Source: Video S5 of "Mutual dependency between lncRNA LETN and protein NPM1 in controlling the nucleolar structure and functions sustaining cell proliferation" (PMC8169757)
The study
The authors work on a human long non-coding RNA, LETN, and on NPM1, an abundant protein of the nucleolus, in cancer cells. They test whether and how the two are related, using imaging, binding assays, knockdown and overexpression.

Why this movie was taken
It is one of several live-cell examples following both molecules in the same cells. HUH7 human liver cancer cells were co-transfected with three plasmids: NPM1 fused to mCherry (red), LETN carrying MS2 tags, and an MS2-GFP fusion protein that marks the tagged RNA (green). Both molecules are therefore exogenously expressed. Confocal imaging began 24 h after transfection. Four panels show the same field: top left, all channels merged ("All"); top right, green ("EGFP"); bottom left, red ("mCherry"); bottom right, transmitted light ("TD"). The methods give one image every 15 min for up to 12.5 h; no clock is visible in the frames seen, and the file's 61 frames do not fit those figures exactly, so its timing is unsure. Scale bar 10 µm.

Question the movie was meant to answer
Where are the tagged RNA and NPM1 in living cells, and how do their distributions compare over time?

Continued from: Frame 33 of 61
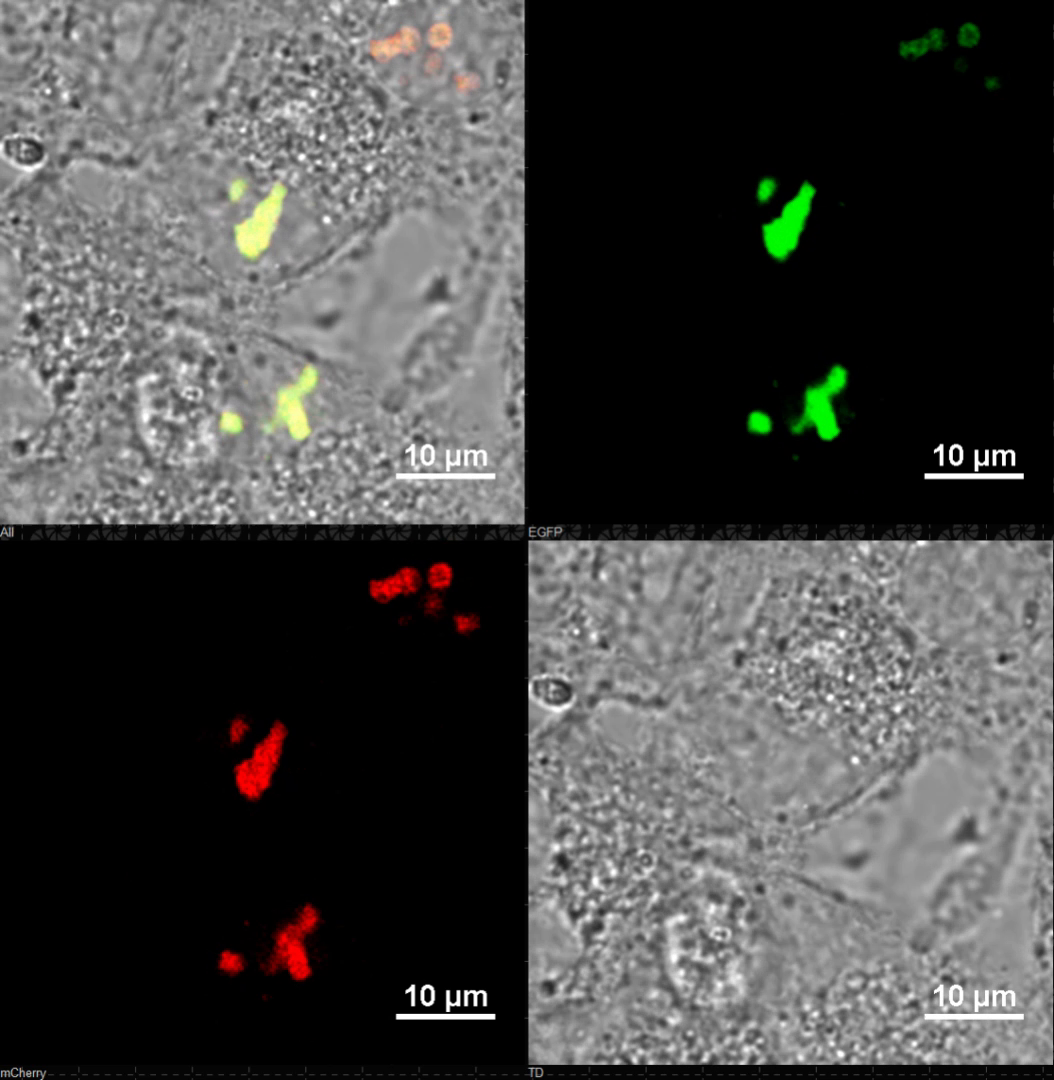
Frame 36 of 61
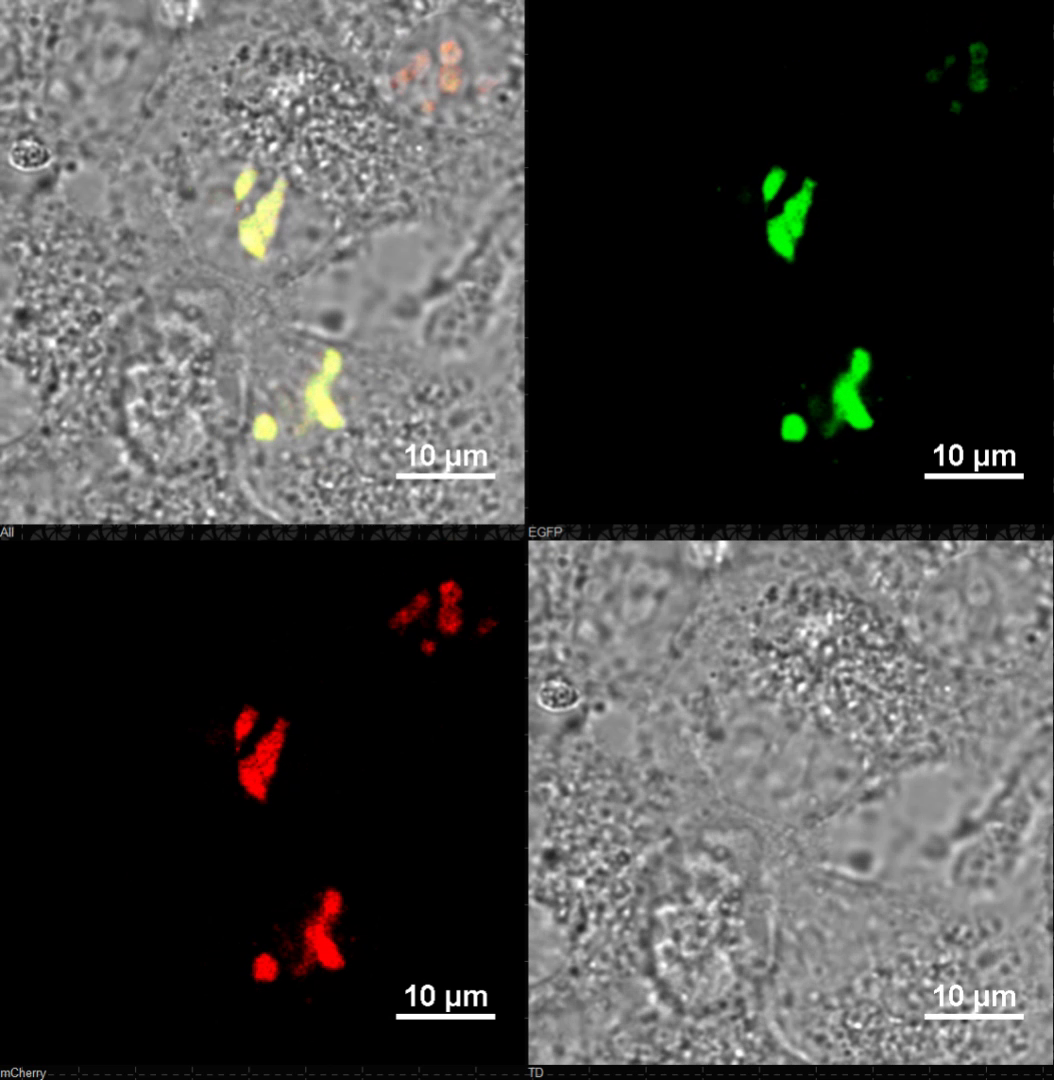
Both daughters keep enlarging their separate smaller nucleoli, and NPM1-mCherry and MS2-GFP rise together in them. In the upper daughter, the small nucleolus lengthens to about 3.5 µm beside the elongated one, yet a dark gap persists. Closeness alone therefore does not make them merge; intervening chromatin probably keeps them apart. In the lower daughter, the outlying nucleolus becomes larger and rounder, while the branched body's side arm stays faint. The two shift about 3 µm with little change in spacing, so the nucleus or whole cell is probably moving. Continued ribosome-factor recruitment fits this growth, but focus also changes.

Thin dark seams now cross the upper daughter's elongated nucleolus in both markers. They may be inner regions or remnants of incomplete coalescence, but near-saturated signal makes this uncertain.

The neighbour's nucleoli change unequally: a second body brightens beside the ringed one as others dim. Nuclear rotation or tilt explains this more simply than rapid disassembly, and both markers follow.

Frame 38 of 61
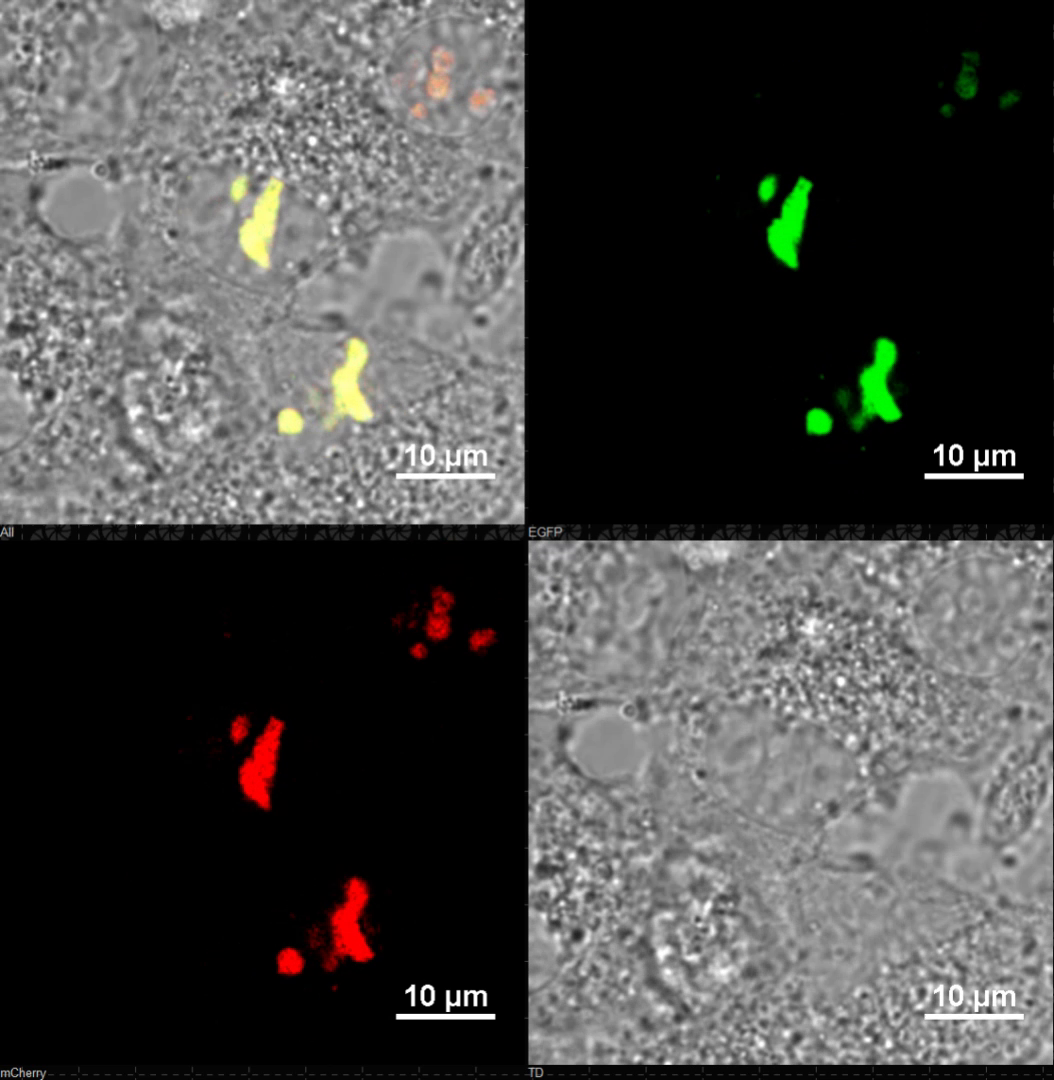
The lower daughter's nucleoli travel together: the branched body and the rounder one shift about 2.5-3 µm in the same direction and keep their spacing. The upper daughter's nucleoli move much less, so this is not stage drift. The nucleus or whole cell is probably migrating, carrying nucleoli held in place by chromatin. The branched body's side arm becomes slightly clearer in both markers.

In the upper daughter, the small nucleolus shrinks from about 3.7 to 3 µm in both NPM1-mCherry and MS2-GFP and stays separate. Because nuclear outlines sharpen, a focal shift is the simplest cause, and some of its earlier growth was probably optical too. The dark seams in the elongated nucleolus largely disappear, as completed coalescence would predict, but a different section or near-saturation could also hide them.

In the neighbour, one nucleolus fades while another at the opposite nuclear side strengthens, again fitting rotation or tilt. NPM1 and MS2-GFP remain together throughout.

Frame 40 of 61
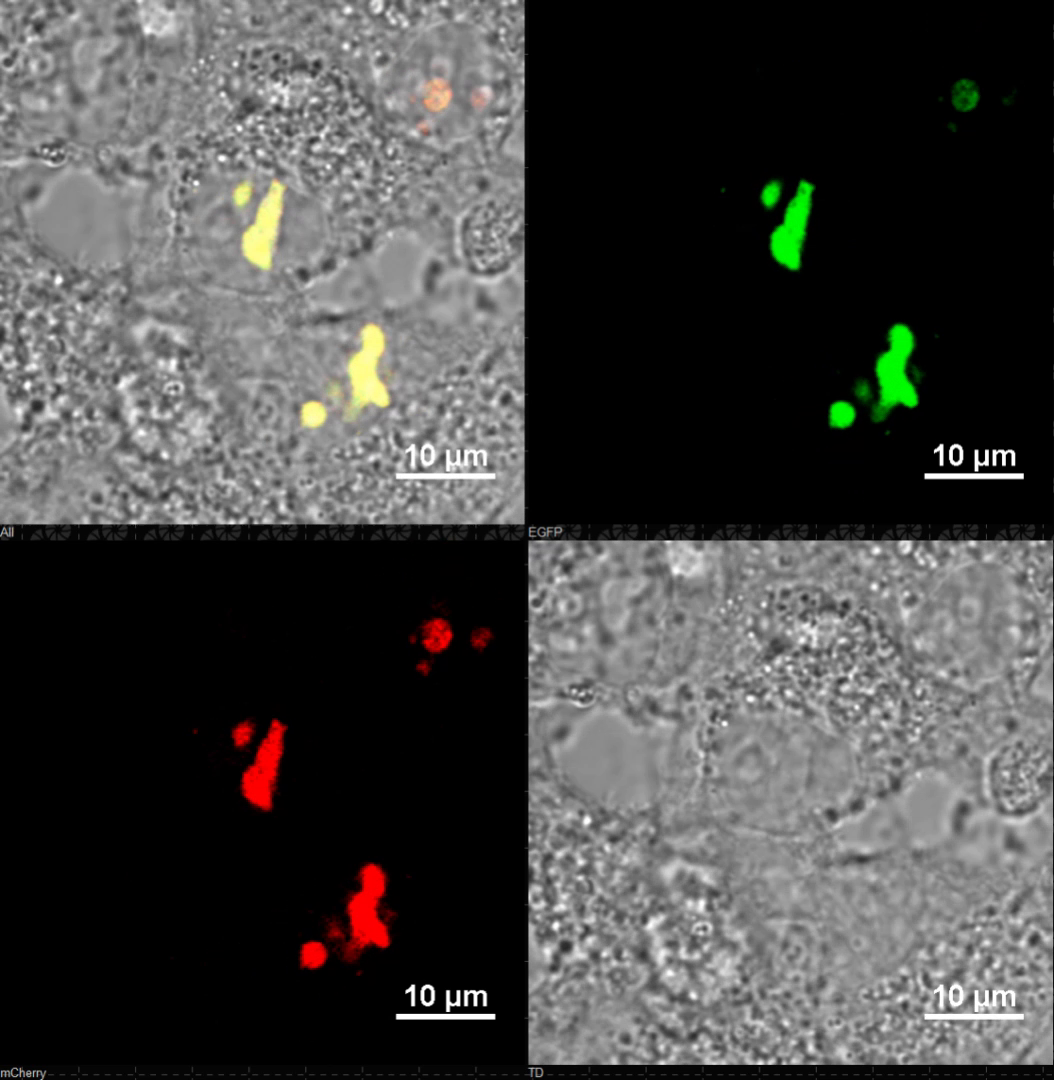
The lower daughter keeps moving its nucleus and so carries its nucleoli with it, and its branched nucleolus is still growing. That body enlarges in section from about 31 to 38 µm² as both NPM1-mCherry and MS2-GFP rise in the cell, whereas the upper daughter's total signal has levelled off; its G1 build-up therefore seems to last longer than its sister's, although more of it may also be tilting into view. The branched body and the rounder one shift another 2-2.5 µm the same way, along with faint satellites carrying both markers. The cell-free gap ahead narrows while another, on the far side of the upper daughter, widens, so the nuclear shift probably belongs to cell migration in a rearranging monolayer. The rounder nucleolus draws only slightly nearer and does not merge.

The upper daughter's nucleoli barely change; the dark gap beside the small one persists, so its separation is stable.

In the neighbour, one of two adjoining nucleoli fades while the other becomes a round, mottled body about 3.5 µm across. This resembles coalescence, but the first dims in place, and a rounded outline remains near its position in transmitted light. It has more likely left the optical section, as another body also dims. Both markers again change together.

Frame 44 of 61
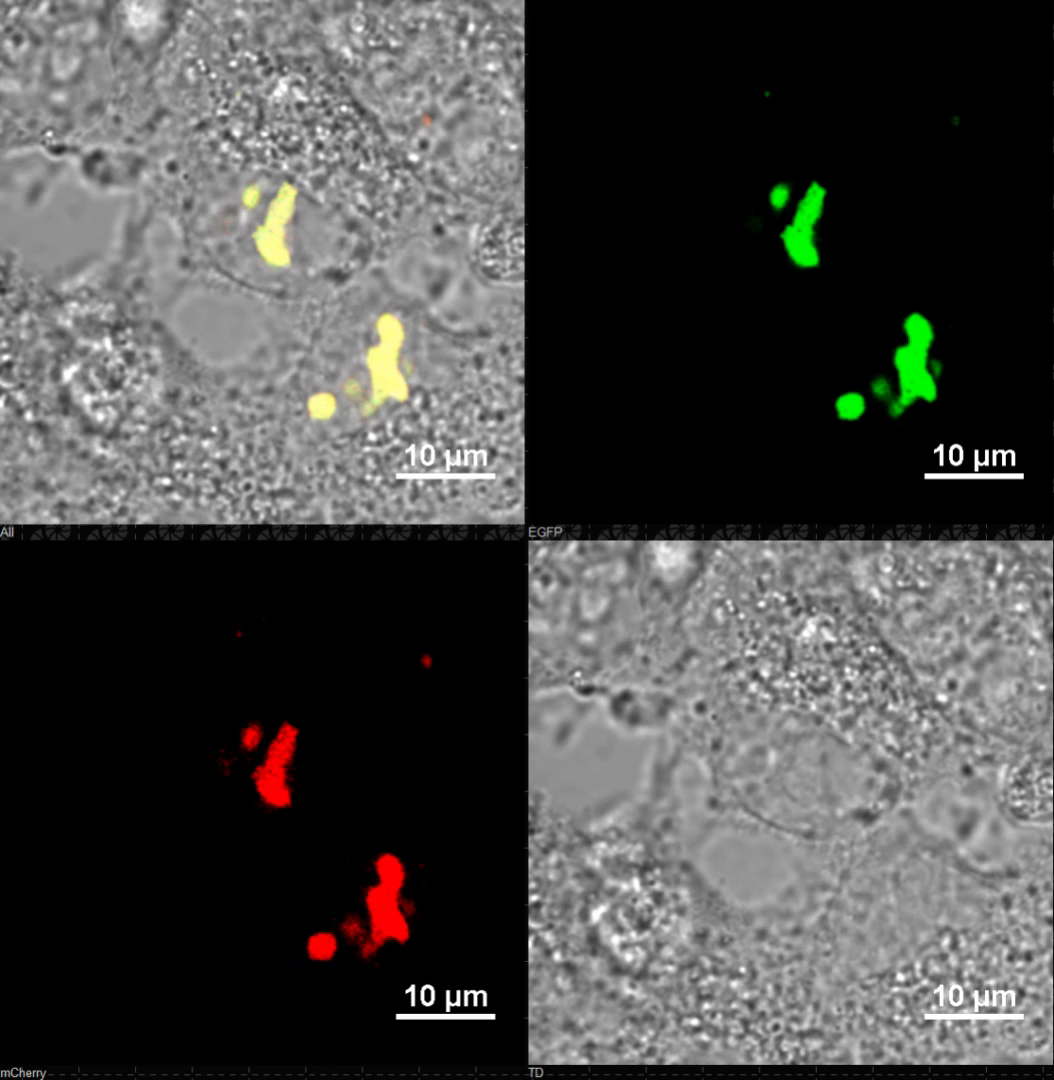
The interphase neighbour abruptly loses nearly all detectable NPM1-mCherry and MS2-GFP. Its round nucleolus is still about as large in frame 41, almost gone by 42, and only a small spot carrying both markers, GFP barely, remains. Mitotic disassembly is possible, but unlike the central cell earlier, this one shows no obvious rounding, retraction or NPM1 haze. Its nuclear outline blurs and seems displaced, so the nucleus has more likely moved or tilted out of the section. The daughters stay bright, excluding general bleaching.

The two daughters lose part of their border: a smooth, apparently cell-free gap opens between them around frame 43 and widens as the granular cell beside it moves away. Remodelled adhesions and uneven traction probably pull the monolayer apart.

Within the daughters, the separate nucleoli still do not fuse. The upper daughter's elongated nucleolus bends slightly, possibly as its nucleus deforms or rotates, while both markers stay together in it.

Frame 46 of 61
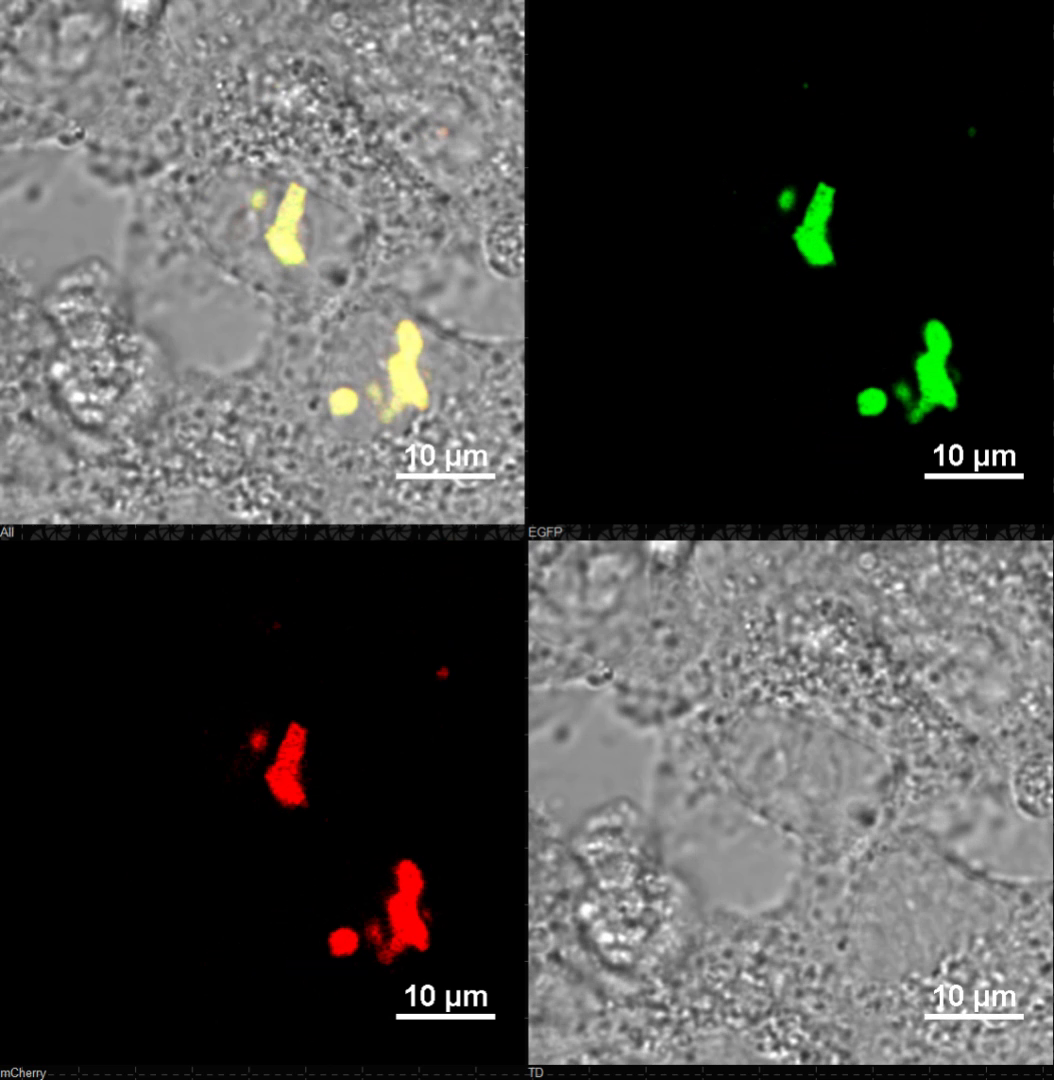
The gap between the daughters and an unlabelled granular cell keeps opening, growing from about 41 to 58 µm², and the granular cell now stands out beside it as a compact, coarsely granular, lobed body. Its bright granular core is about the same size as at frame 44, so what changes is mainly its margin, which sharpens as only a thin strand is left between this gap and the older one beyond. Retraction of its edge under actomyosin tension probably contributes, along with refocusing. Mitotic rounding or early death is possible, but I see neither a metaphase plate nor clear blebbing.

The lower daughter's nucleoli travel about 2 µm away from this gap, as a set with unchanged spacing. The upper daughter's shift only about 1 µm, so drift may account for part of the motion but not all. The separate bodies still do not fuse, as expected if chromatin holds them apart. The upper daughter's small nucleolus shrinks and dims in both NPM1-mCherry and MS2-GFP, while the elongated one beside it stays bright, so it is probably slipping out of focus.

The neighbour keeps just its tiny spot carrying both markers and still does not round up, which continues to argue against mitosis.

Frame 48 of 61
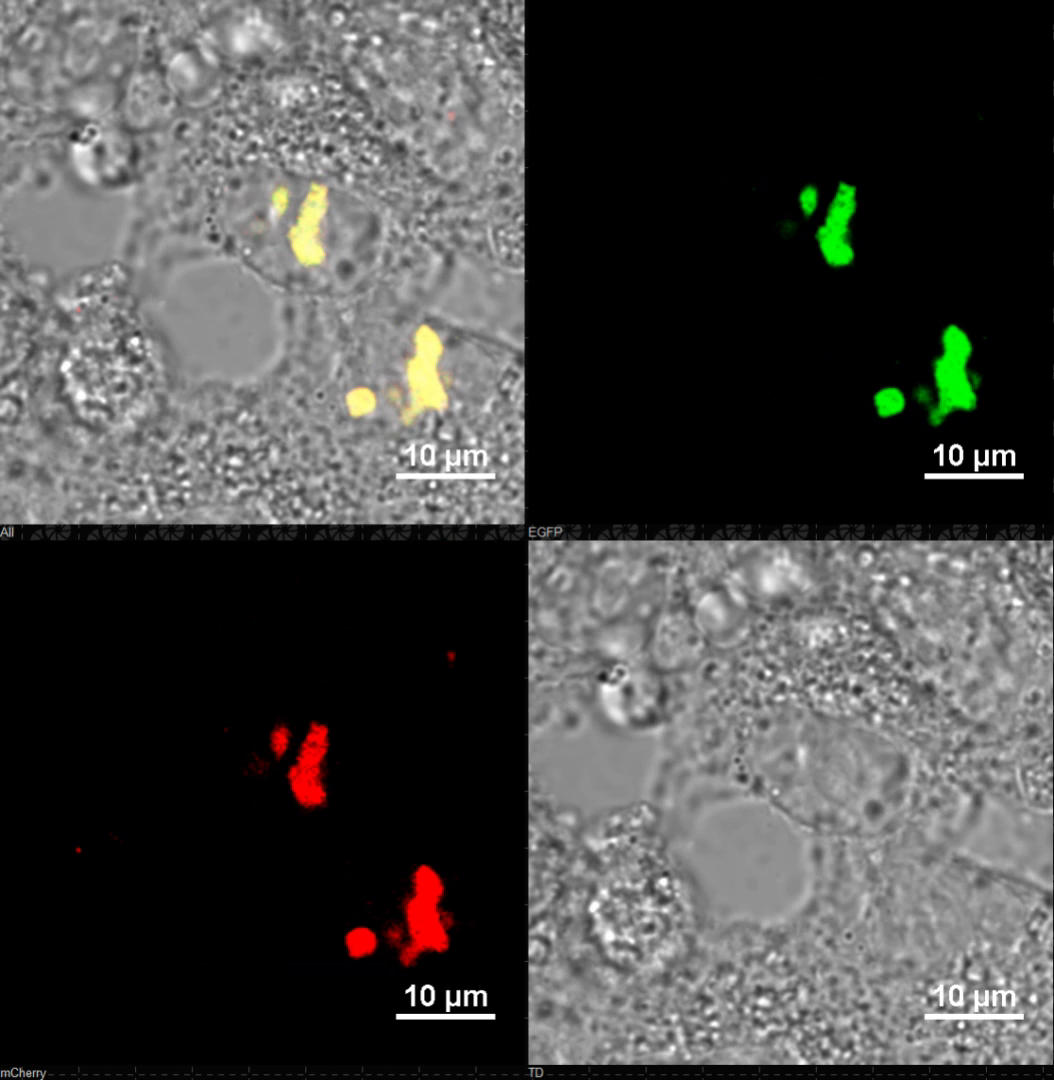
The upper daughter's small nucleolus regains size and brightness in NPM1-mCherry and MS2-GFP together, supporting the earlier reading that it had slipped out of focus rather than shed its contents. As it returns, the arm of the elongated nucleolus beside it dims in both markers at frame 47 and partly recovers, and a faint third body appears. A slight tilt of the nucleus would explain this best. The two nucleoli keep their spacing and do not fuse, as expected if chromatin holds them apart.

Both daughters' nucleoli shift about 2 µm the same way, and the granular cell moves that way too but less, so collective movement or drift is likelier here than independent migration.

The gap beside the daughters enlarges from about 58 to 96 µm² and becomes rounder and smooth-edged, probably because the bordering cells are under tension. The granular cell stays compact, and a first small mCherry speck without MS2-GFP shows in it at frame 48. Rounded, bleb-like swellings appear among other unlabelled cells, possibly from stress or local rounding. The neighbour retains only a trace of NPM1; its MS2-GFP is now barely detectable, and it still has not rounded up.

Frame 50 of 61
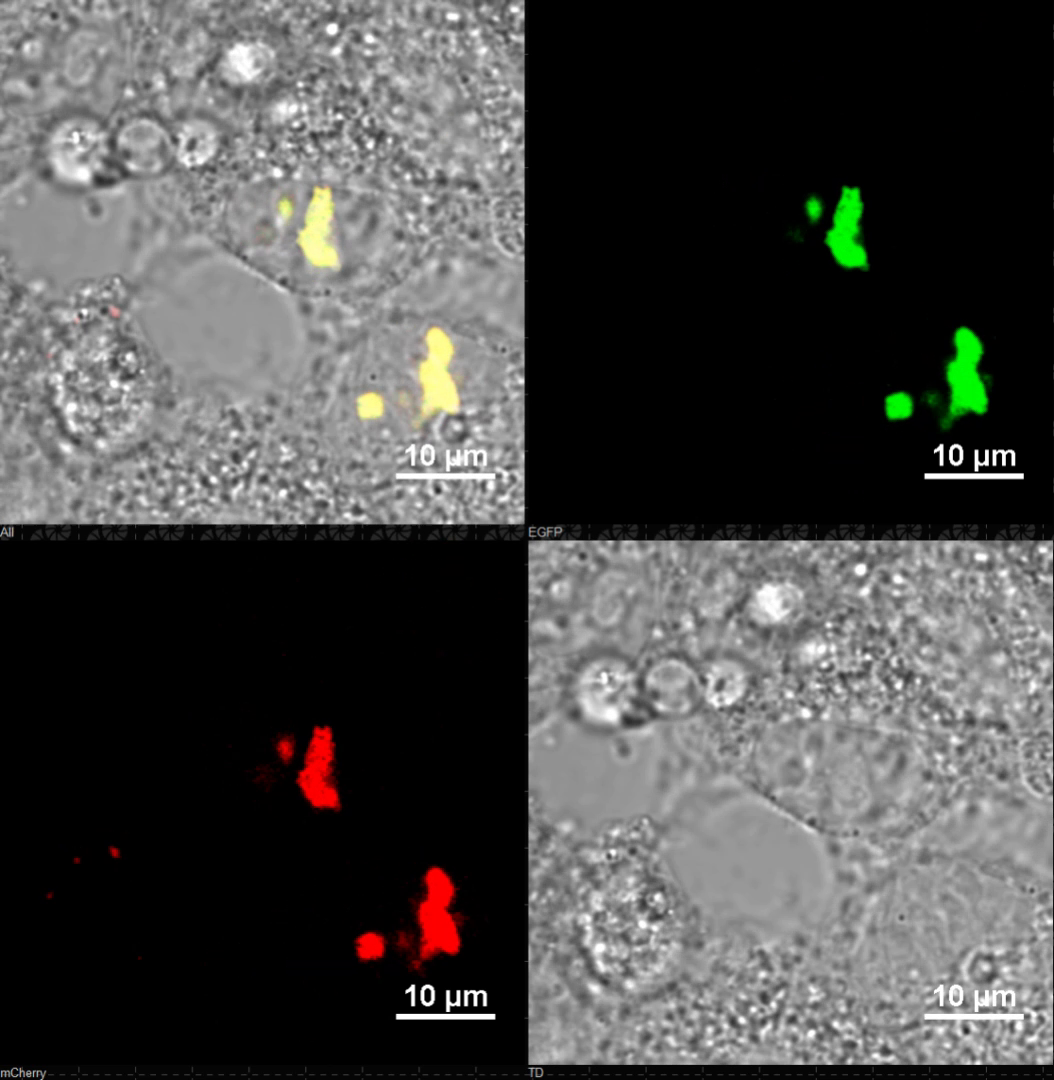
The daughters hold their G1 nucleoli steady while the monolayer around them keeps opening. NPM1-mCherry and MS2-GFP stay together in the same bodies, which shift about 1 µm in the same direction in both cells without fusing. The upper daughter's small nucleolus and the lower daughter's side arm dim in both markers, most simply because of a focal change.

The gap widens from roughly 13 to 16 µm, and the upper daughter's border beside it straightens, as expected if cortical actomyosin holds that free edge taut.

The bleb-like bodies, 4-6 µm across, sharpen and rearrange into a row at the margin of the older gap. They are too small for whole cells and move quickly, so they are probably blebs or apoptotic fragments loosely attached above the monolayer.

The granular cell shows a few mCherry specks without MS2-GFP, possibly autofluorescent lysosomes or mCherry surviving degradation, not nucleoli. The neighbour's last trace is gone; it still does not round up.

